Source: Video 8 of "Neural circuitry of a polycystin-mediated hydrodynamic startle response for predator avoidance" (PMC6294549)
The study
The authors examine how 3-day-old nectochaete larvae of the annelid Platynereis dumerilii behave when the water around them is disturbed, and which sensory cells, genes and neural circuits are involved. These larvae swim with bands of beating cilia and have parapodia (paired appendages with spiny chaetae) on three trunk segments.

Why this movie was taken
It is part of the tests of CRISPR mutants in polycystin genes. One larva homozygous for the PKD1-1 i1 allele (label at top left) is glued by the trunk to a glass-bottom dish and exposed to a high-intensity stimulus from a vibrating tungsten filament. Fluorescent 1 µm beads in the water show the flow made by the cilia; here they appear as bright streaks. Single grey-scale panel, high-speed recording (230-350 frames per second stated for the wild-type experiments). The printed clock is relative to stimulus start, from -39.60 to 450.00 ms. No scale bar. The caption does not say whether the filament faces the head or the posterior end.

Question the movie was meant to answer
What, if anything, do the parapodia, the body and the cilia-driven flow of this mutant larva do before, during and after a strong vibration?

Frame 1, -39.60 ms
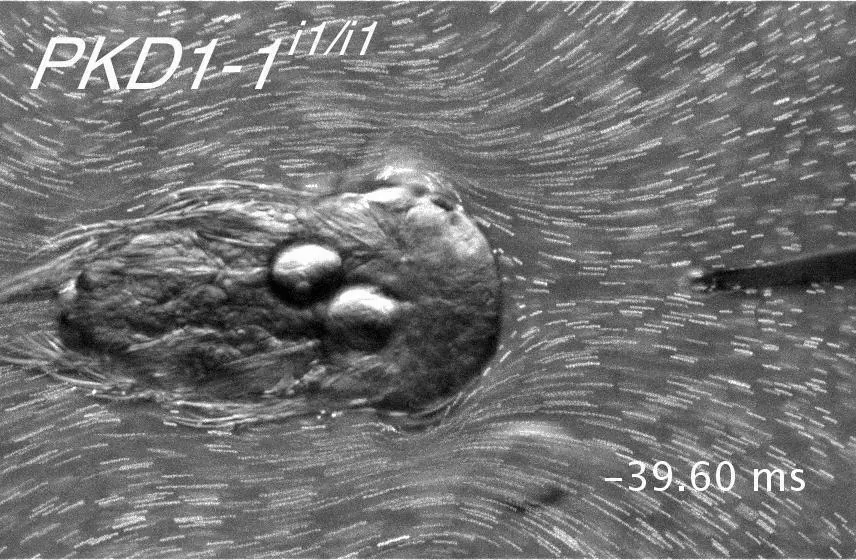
The larva is in its undisturbed swimming state, with its ciliary bands pumping water while its trunk is held by glue. The broad, rounded end is almost certainly the head, because the chaetae sweep back toward the narrow opposite end, so the filament tip lies in front of the head. The two refractile spheres are probably yolk lipid droplets.

Multiciliated cells of the prototroch, the main locomotor band, ring the base of the head. Bead tracks converge ahead of the larva, curve around the head and crowd past its flanks beside a hazy fringe, as expected if these cilia are beating. A single frame does not give flow direction, but forward-swimming larvae drive water from head to tail. The parapodia are folded, with chaetae lying close along both sides of the trunk.

In wild-type larvae, a strong vibration makes the cilia stop and muscles raise the parapodia, spreading the chaetae. Ciliated sensory neurons detect the water movement and signal through the nervous system to ciliated cells and muscles. PKD1-1 encodes a polycystin, a membrane protein family linked to mechanosensation, often in cilia. The coming stimulus tests whether this homozygous mutant can still turn water movement into that coordinated response.

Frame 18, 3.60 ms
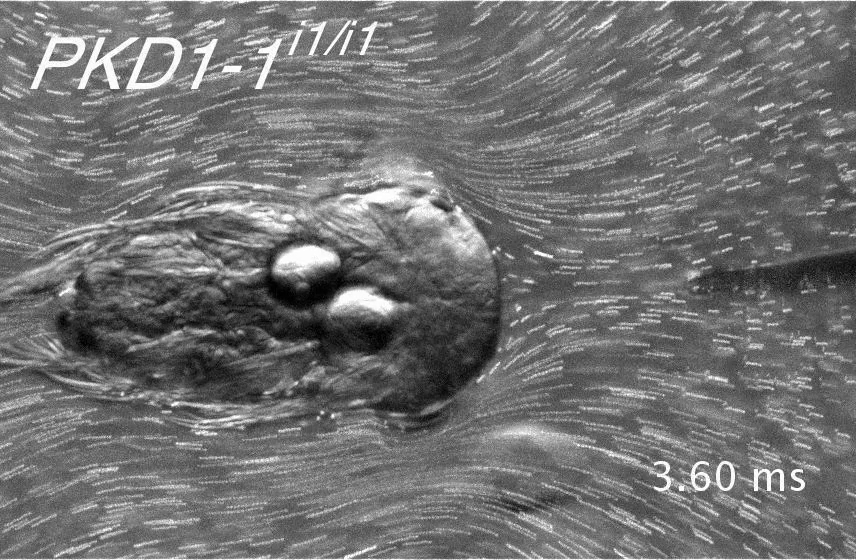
The larva is still in its pre-stimulus state: its cilia keep pumping and its parapodia stay folded, although the vibration has just reached the water. Through the baseline, beads ahead of the head shift toward it, then follow the same curved paths past its flanks. This supports the head-to-tail flow expected from effective strokes of the prototroch, so the mutation has not abolished ciliary beating.

By 3.60 ms the filament is blurred and bead tracks beside it look jagged, showing that the stimulus has begun. The head, trunk outline and chaetae have not moved, so there is no sign of muscle contraction. This does not yet reveal a mutant defect: sensory transduction, synaptic transmission and muscle activation probably need longer than a few milliseconds. The beads' streaks also appear to combine several exposures, so a very recent ciliary arrest could be hidden.

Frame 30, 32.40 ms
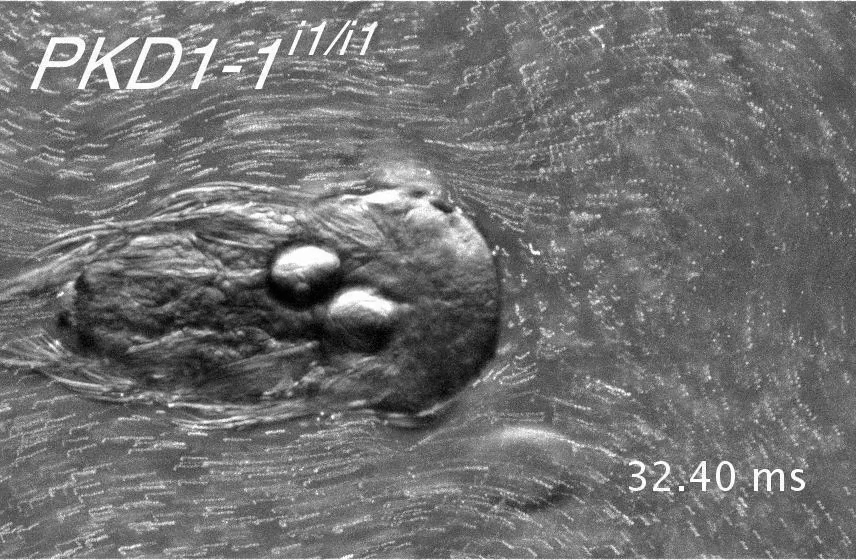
The larva is now within a strong water disturbance but shows no startle movement. Its parapodia stay folded, with chaetae along the trunk in their earlier positions, and neither head nor trunk has shortened or bent. The muscles that raise the parapodia have therefore produced no visible contraction by 32.40 ms.

The water has changed instead. Ahead of the head, smooth bead tracks become jagged, then break into scattered dots and crosswise trails as the filament blurs out of view. This is most simply the vibration shaking the beads. Beside the trunk, beads still drift tailward on kinked tracks, but between 18.00 and 32.40 ms most advance only about half to two-thirds as far as in the step before. The body is not yet moving, so body motion does not explain this. The prototroch may be starting to slow; in a weakly stimulated wild-type larva from the same study, flow weakens at about 26-40 ms before stopping. Opposing or crosswise stimulus flow could also hold the beads back.

The stimulus has evidently reached the larva, so the missing movement fits impaired mechanosensation through PKD1-1, but it is still early: a delayed response remains possible.

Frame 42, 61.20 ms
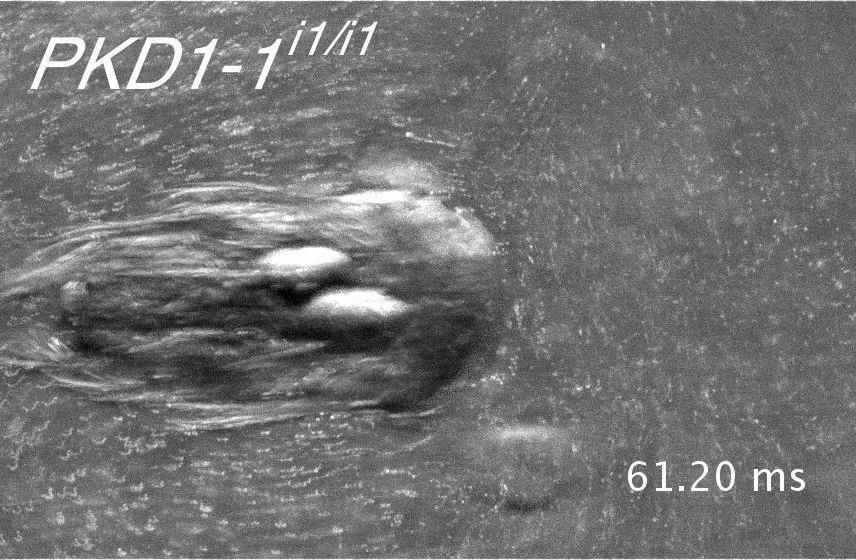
The larva is now being rocked back and forth along its long axis, most simply because the vibration is shaking it passively, with no sign of a startle contraction. Slight at 46.80 ms and strong by 61.20 ms, the smear extends both droplets toward head and tail alike and blurs the head and trunk together. A muscular contraction should instead shorten or bend the body. The streaks combine exposures, so a small contraction could be hidden.

The parapodia remain folded, with chaetae still close along the flanks, so the muscles that raise them have produced no visible elevation despite obvious mechanical input. This is consistent with a failed startle, though it does not show where the pathway would fail.

Cilia-driven flow drops further, then becomes unreadable. At 46.80 ms, before the strong rocking, beads beside the trunk still creep tailward but by only about half their earlier step, and some outer ones hardly move. By 61.20 ms few fresh bead positions can be made out, and the short hooks are mostly what remains of earlier tracks. Shaking explains that loss, but the early slowing leaves room for a real, brief weakening or arrest of the prototroch.

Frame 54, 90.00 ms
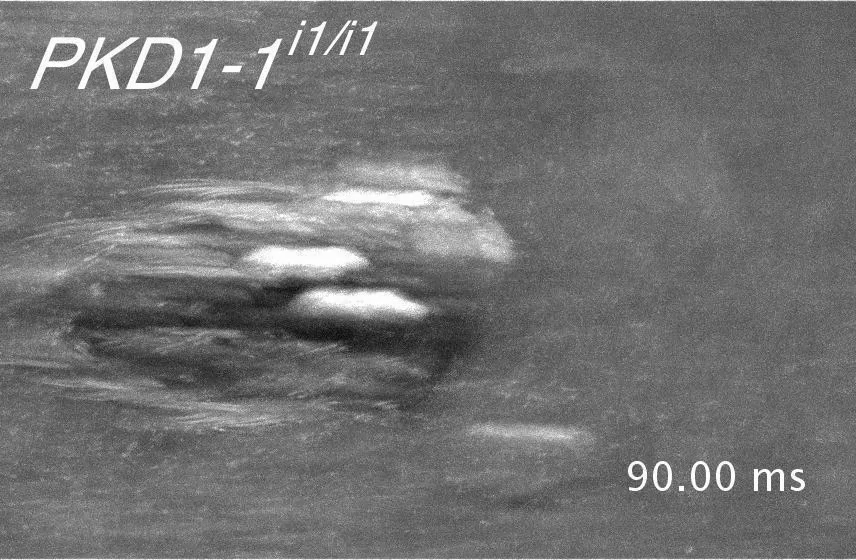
The mutant larva still makes no visible startle movement by 90.00 ms, although the shaking grows stronger. Both droplets smear further toward head and tail, while the head and trunk keep their overall form. A bright drop outside the body, ahead of one side of the head and probably dried glue on the dish, stretches by a similar amount. This shared motion means that the whole preparation is moving relative to the camera; muscle contraction would shorten or bend the larva alone.

The parapodia appear folded, with chaetae still sweeping back along both flanks. In a strongly stimulated wild-type larva from the same study, the raised chaetae become visible through comparable blur only at about 80-93 ms, so a response of normal speed could barely be showing yet. Failed mechanosensation through PKD1-1 would explain the folded posture, but a delay, weak muscles or faulty downstream signalling are not excluded.

Protrotroch activity can no longer be read: bead tracks around the larva fade into lengthwise haze as motion blur increases. Their loss is not evidence that the cilia have stopped.

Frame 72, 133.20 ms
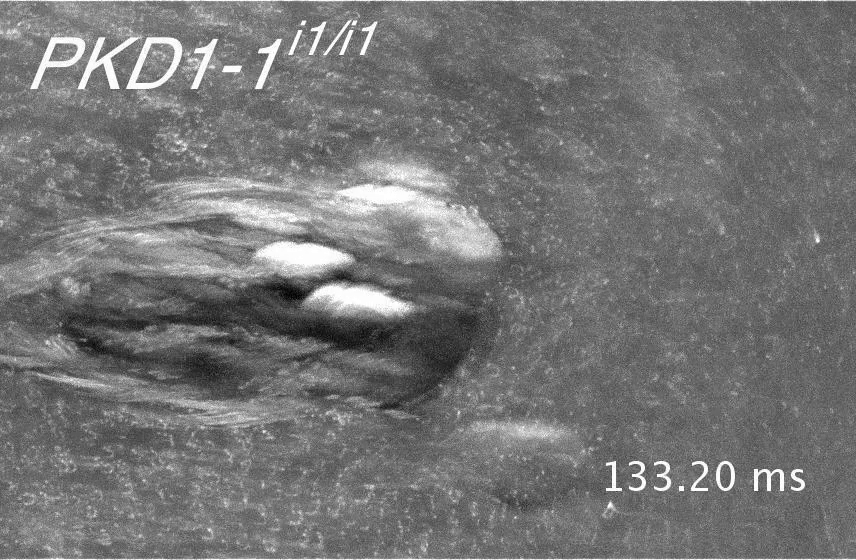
The larva is being shaken less, and this easing uncovers no startle posture. Both droplets' smears shrink from each end about an unchanged centre and the head margin sharpens, as expected if passive rocking is dying down. The trunk has not shortened or bent, and the chaetae still lie swept back along both flanks. By 133.20 ms the parapodia have stayed folded well past the usual wild-type onset, so failure to elevate them now fits better than delay. Loss of PKD1-1-dependent mechanosensation is the likely cause, although this one larva cannot exclude a defect in downstream neurons or muscles.

Beads are visible again, but as dots and short hooks around the head and flanks. The long, smooth rearward tracks seen before the stimulus have not returned. The prototroch cilia may therefore be slowed or arrested, which would mean that some sensory input still reaches them. Residual shaking could also break up the tracks, so arrest is not established.

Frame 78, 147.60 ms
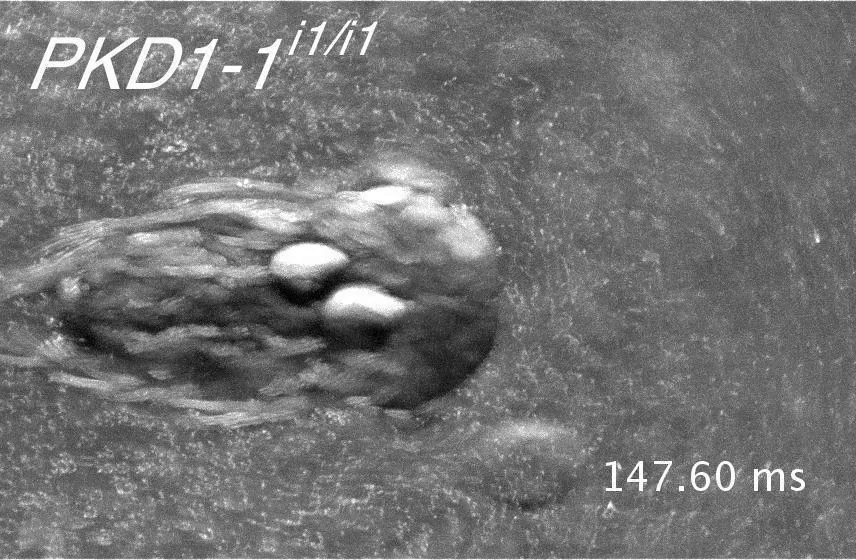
The larva is coming back toward rest without having startled, as passive rocking fades further. Both droplets are nearly round again and keep their spacing, and the drop on the dish sharpens with them, so this is the shared shaking dying down, not muscle relaxing after a contraction. With less blur, the chaetal bundles stand out along both flanks, still swept back. In a strongly stimulated wild-type larva from the same study, the chaetae are widely fanned and the head is pulled back by this time. Raised parapodia would be easy to see here, so the elevator muscles have produced no visible response by 147.60 ms.

The ciliary question stays open. Beads beside the head and trunk still appear as dots, hooks and small loops, without the long rearward tracks of the baseline. These loops record vibration and do not in themselves show that cilia have stopped. A few bead clusters beside the trunk edge tailward between 133.20 and 147.60 ms, by less than their baseline step. Weak pumping therefore seems likelier than a complete standstill, but a prototroch still slowed by some PKD1-1-independent input, or one just recovering, would look the same.

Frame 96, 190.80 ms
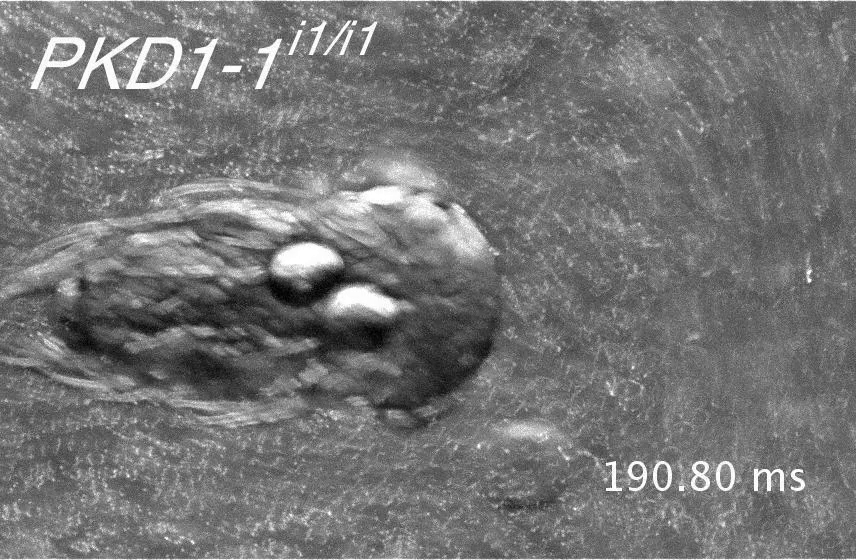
The mutant larva has settled almost to rest, still shows no startle, and is already moving water tailward. As the shaking fades, the droplets become rounder without changing their spacing, and fine oblique fibres or chaetae emerge in the trunk behind the head. These most likely sharpen through reduced blur, since the body outline does not shorten or bend. The chaetal bundles remain swept back along both flanks, so the parapodial elevator muscles have produced no visible response by 190.80 ms. A small body contraction hidden by earlier blur now leaves no trace, though a brief, fully reversed one is not excluded.

Beneath the loops and dots, beads beside the trunk drift tailward between 147.60 and 190.80 ms at about 80% of their pre-stimulus pace. The prototroch is therefore probably beating effectively, even though the smooth tracks have not returned. Ahead of the head the vibration still dominates: a bright particle beside the filament mainly crosses the body axis. In a weakly stimulated wild-type larva from the same study, beads stand still throughout this period, so a lasting arrest of that kind is absent here. A shorter one, ended by about 150 ms, remains possible.

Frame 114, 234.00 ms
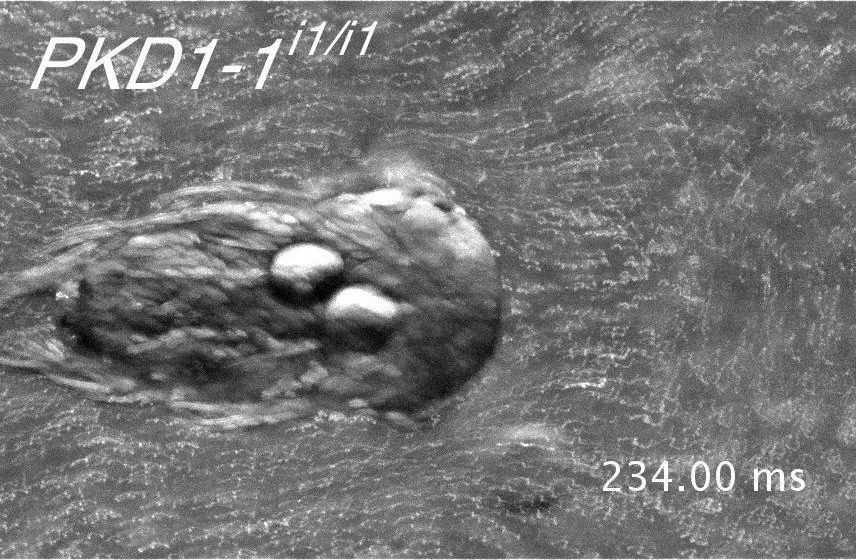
The prototroch cilia are visibly driving water toward the tail at about their pre-stimulus pace. Between 205.20 and 234.00 ms, the dots and oblique marks around the larva join into long, aligned trails that converge on the head and curve along the flanks. Beside the trunk, beads cover about the same distance from 190.80 to 234.00 ms as they did before the stimulus. One bright bead ahead of the head, first seen at 190.80 ms, advances toward it at every step and keeps, on average, about the pace of beads there at baseline. The remaining zigzags record residual vibration.

At this small scale water has little inertia, so sustained flow means that the cilia are beating. The lengthening of the tracks is mostly vibration fading off a current that is already running, and should not be read as the moment of a ciliary restart. In two stimulated wild-type larvae from the same study, beads around the trunk hardly drift at this time. This mutant's cilia therefore either escaped the usual prolonged arrest or stopped only briefly under the heaviest shaking.

The parapodia stay folded and the trunk keeps its length, so the muscular part of the startle is still missing.

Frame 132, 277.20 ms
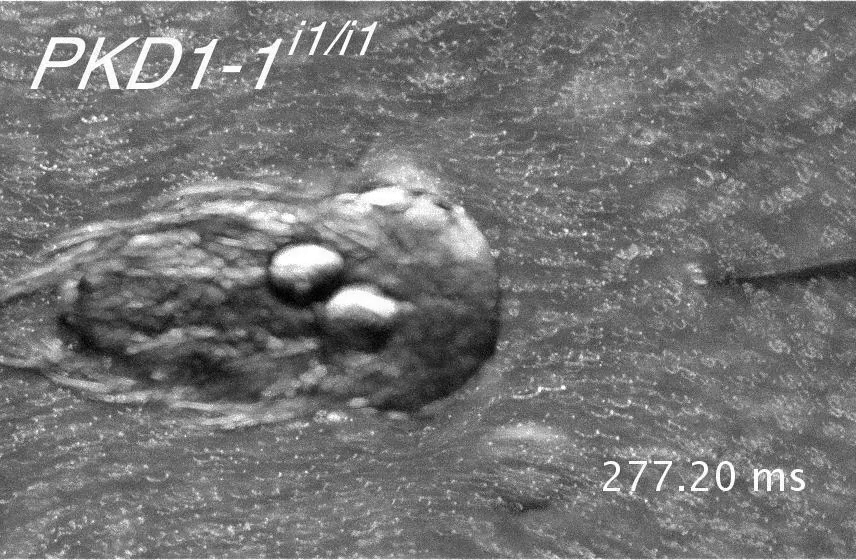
The prototroch cilia keep driving water toward and past the head as the stimulus dies away. The filament reappears as a faint smear at 248.40 ms and sharpens by 277.20 ms, while crosswise bead tracks around it shrink to small loops. The bright bead ahead of the head keeps moving toward it, and beads beside the trunk drift tailward at about the baseline pace, so the cilia, and no longer the vibration, set the net flow around the larva. Aligned trails also become readable farther toward the filament.

This outward spread of readable tracks follows the fading disturbance at the filament, while the pump at the head base runs on unchanged. Near the filament, loops still outweigh net drift, so flow there remains harder to read.

The chaetae remain swept back and the trunk neither shortens nor bends. No late parapodial elevation follows the stimulus, so the mutant's muscular startle looks absent, not delayed: in a strongly stimulated wild-type larva from the same study the chaetae are still fully spread at this time.

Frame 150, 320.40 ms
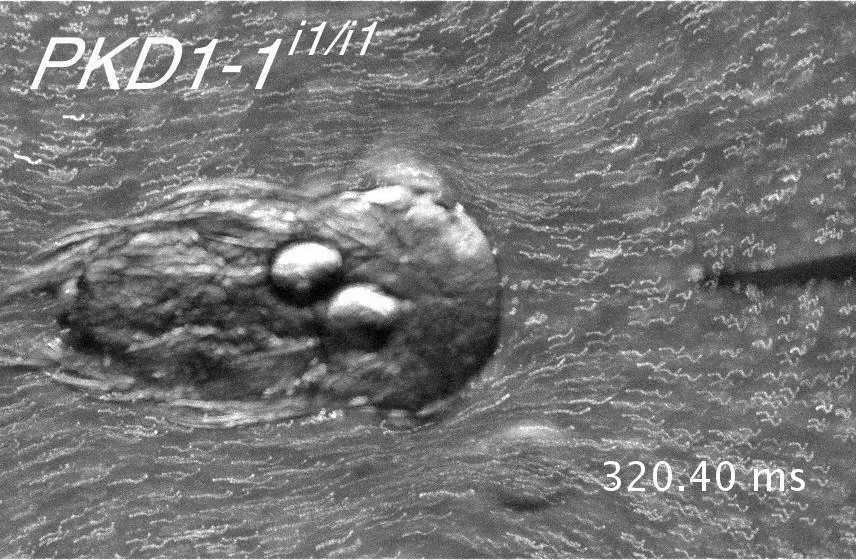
The prototroch cilia keep drawing water toward the head and past the flanks while the last of the vibration fades. A particle clump between the filament and the head moves toward the head at every step, so pumping continues throughout. Bead tracks nevertheless look broken and looped at 291.60 ms, then open into zigzags at 306.00 ms and long, gently wavy lines by 320.40 ms. Net drift beside the trunk changes little meanwhile and matches the pre-stimulus pace, so this is shaking shrinking relative to a continuing current, with no sign of a rise in ciliary output. Tracks are longest near the head and still jagged around the filament, placing the pump at the larva and the disturbance at the filament.

Broken tracks are thus a poor sign of ciliary arrest, since they occur here during clear net flow. Only the displacement of beads over several steps reports what the cilia are doing.

The parapodia remain folded and the trunk unshortened, so this mutant maintains swimming-type flow without a visible muscular startle.

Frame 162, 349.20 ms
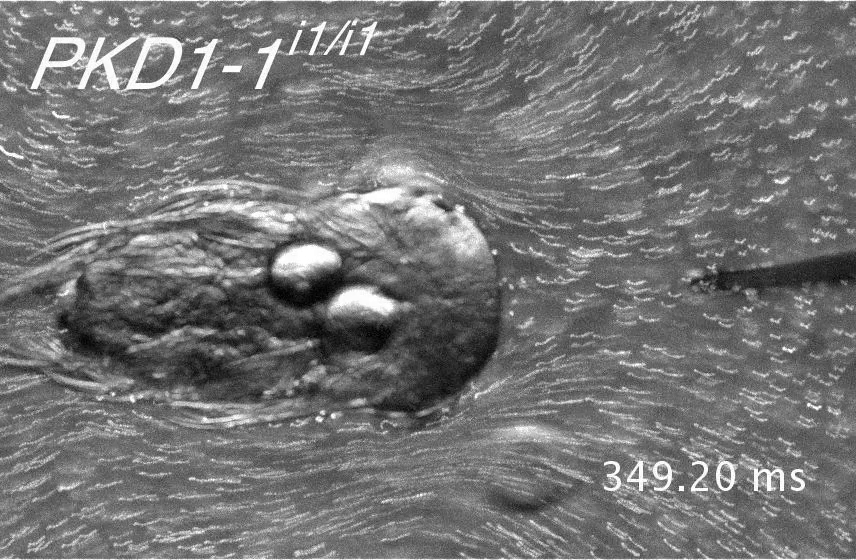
The prototroch cilia are pumping steadily, and no startle has appeared as the vibration dies away. Two bright particles ahead of the head move toward it by nearly equal amounts in each step from 320.40 to 349.20 ms, so net flow is roughly constant. Bead tracks meanwhile change from zigzags to smoother lines by 334.80 ms, then show small hooks near the filament at 349.20 ms. Residual filament motion most simply explains these changes in track shape.

Water still converges ahead of the head and curves past both flanks. A few beads directly in front of the head barely move, as expected where the oncoming stream divides, though they may be stuck to its surface.

The chaetae remain swept back and the trunk keeps its length. Pumping therefore continues without parapodial elevation, consistent with a mutant whose ciliary motor works but whose startle pathway is not triggered.

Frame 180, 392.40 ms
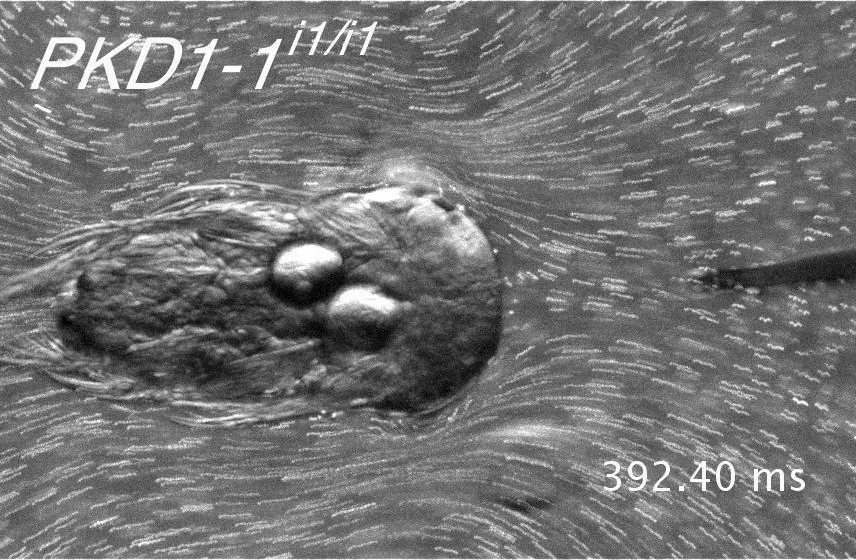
The prototroch cilia keep up a steady swimming-type current, and the larva still makes no startle movement. From 349.20 to 392.40 ms, beads midway between the head and the filament move toward the head by small, roughly similar steps, while their hooked tracks straighten into short, smooth lines. Because net drift does not visibly jump as the hooks disappear, fading vibration explains the straightening better than stronger or restarted beating. A few small kinks persist beside the filament, so the water there is not yet fully calm.

The stream again divides in front of the head and curves past both flanks, much as it did before the stimulus. One bead on the head margin stays fixed while others pass, so it is probably stuck there.

The chaetae remain swept back and the trunk unshortened. This recovery shows that the ciliary pump survived the stimulus, but cannot reveal whether it paused earlier. The missing parapodial elevation remains the clearer sign of a mutant defect.

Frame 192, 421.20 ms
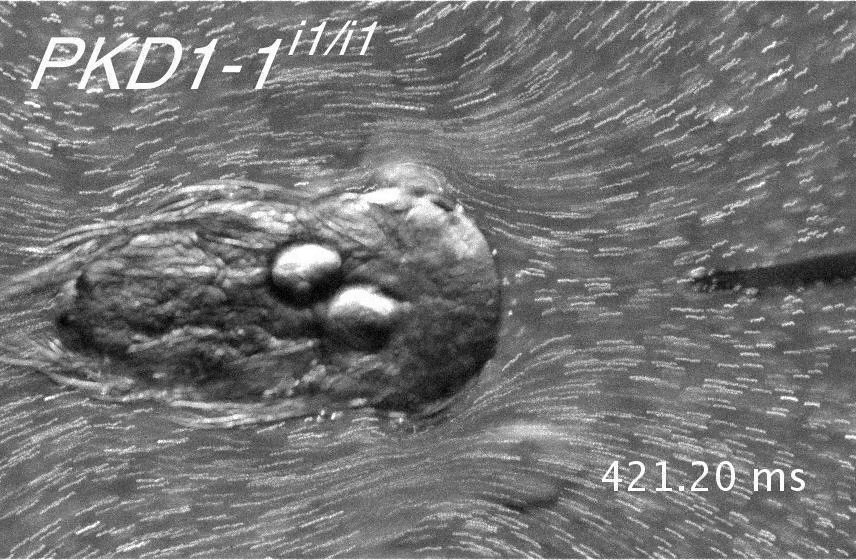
The prototroch cilia continue to pump a steady swimming-type current, and the larva itself shows no visible change. Beads ahead of the head advance toward it in small steps before the stream divides and curves past both flanks. Near the filament, tracks are still kinked at 406.80 ms but mostly smooth by 421.20 ms, without an obvious jump in bead displacement. This is best explained by the last vibration dying away, not by a change in ciliary beating. Two beads at the front of the head hold their places while others pass, so they are probably stuck to its surface or caught in the nearly still water where the stream splits.

The chaetae remain swept back and the trunk keeps its length, so there is still no late parapodial elevation. The intact pumping argues against general loss of ciliary function. Failed PKD1-1-dependent sensing therefore remains the likely explanation, although this larva's muscles and downstream neurons have not been tested separately.

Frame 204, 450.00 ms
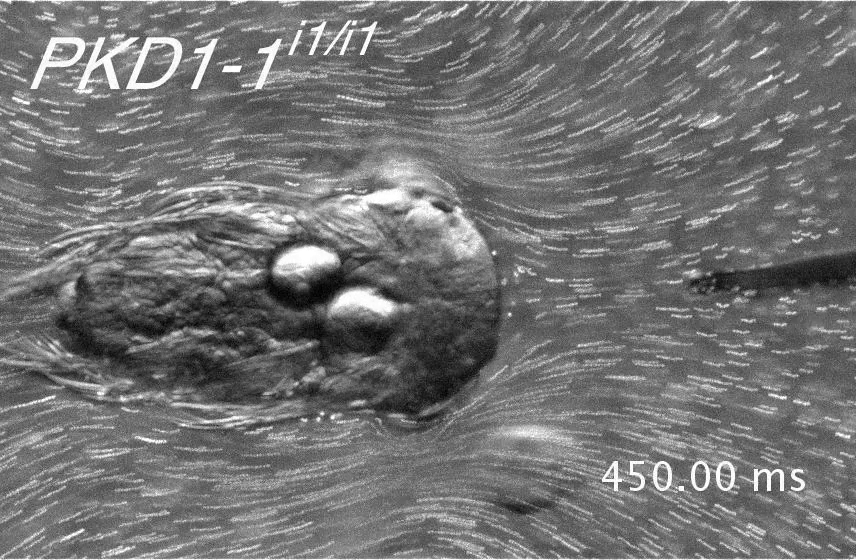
The mutant larva ends the recording as it began it, with its prototroch cilia pumping a steady swimming-type current and its parapodia folded. Beads midway between the filament and the head keep advancing toward it in small steps, and the stream still divides in front of the head and curves past both flanks. The hazy fringe beside the base of the head changes shape from frame to frame, probably because the prototroch cilia are beating, although single strokes cannot be resolved. Small kinks remain near the filament at 450.00 ms, so the water there is still not completely calm.

The chaetae stay swept back and the trunk keeps its length, so no parapodial elevation became visible throughout the recording. A brief ciliary arrest during the heaviest shaking remains unproven. Working cilia with a missing muscular startle fit PKD1-1 being needed to detect water movement, but locating the fault in the sensory cells would require recording their activity or stimulating the downstream circuit directly.

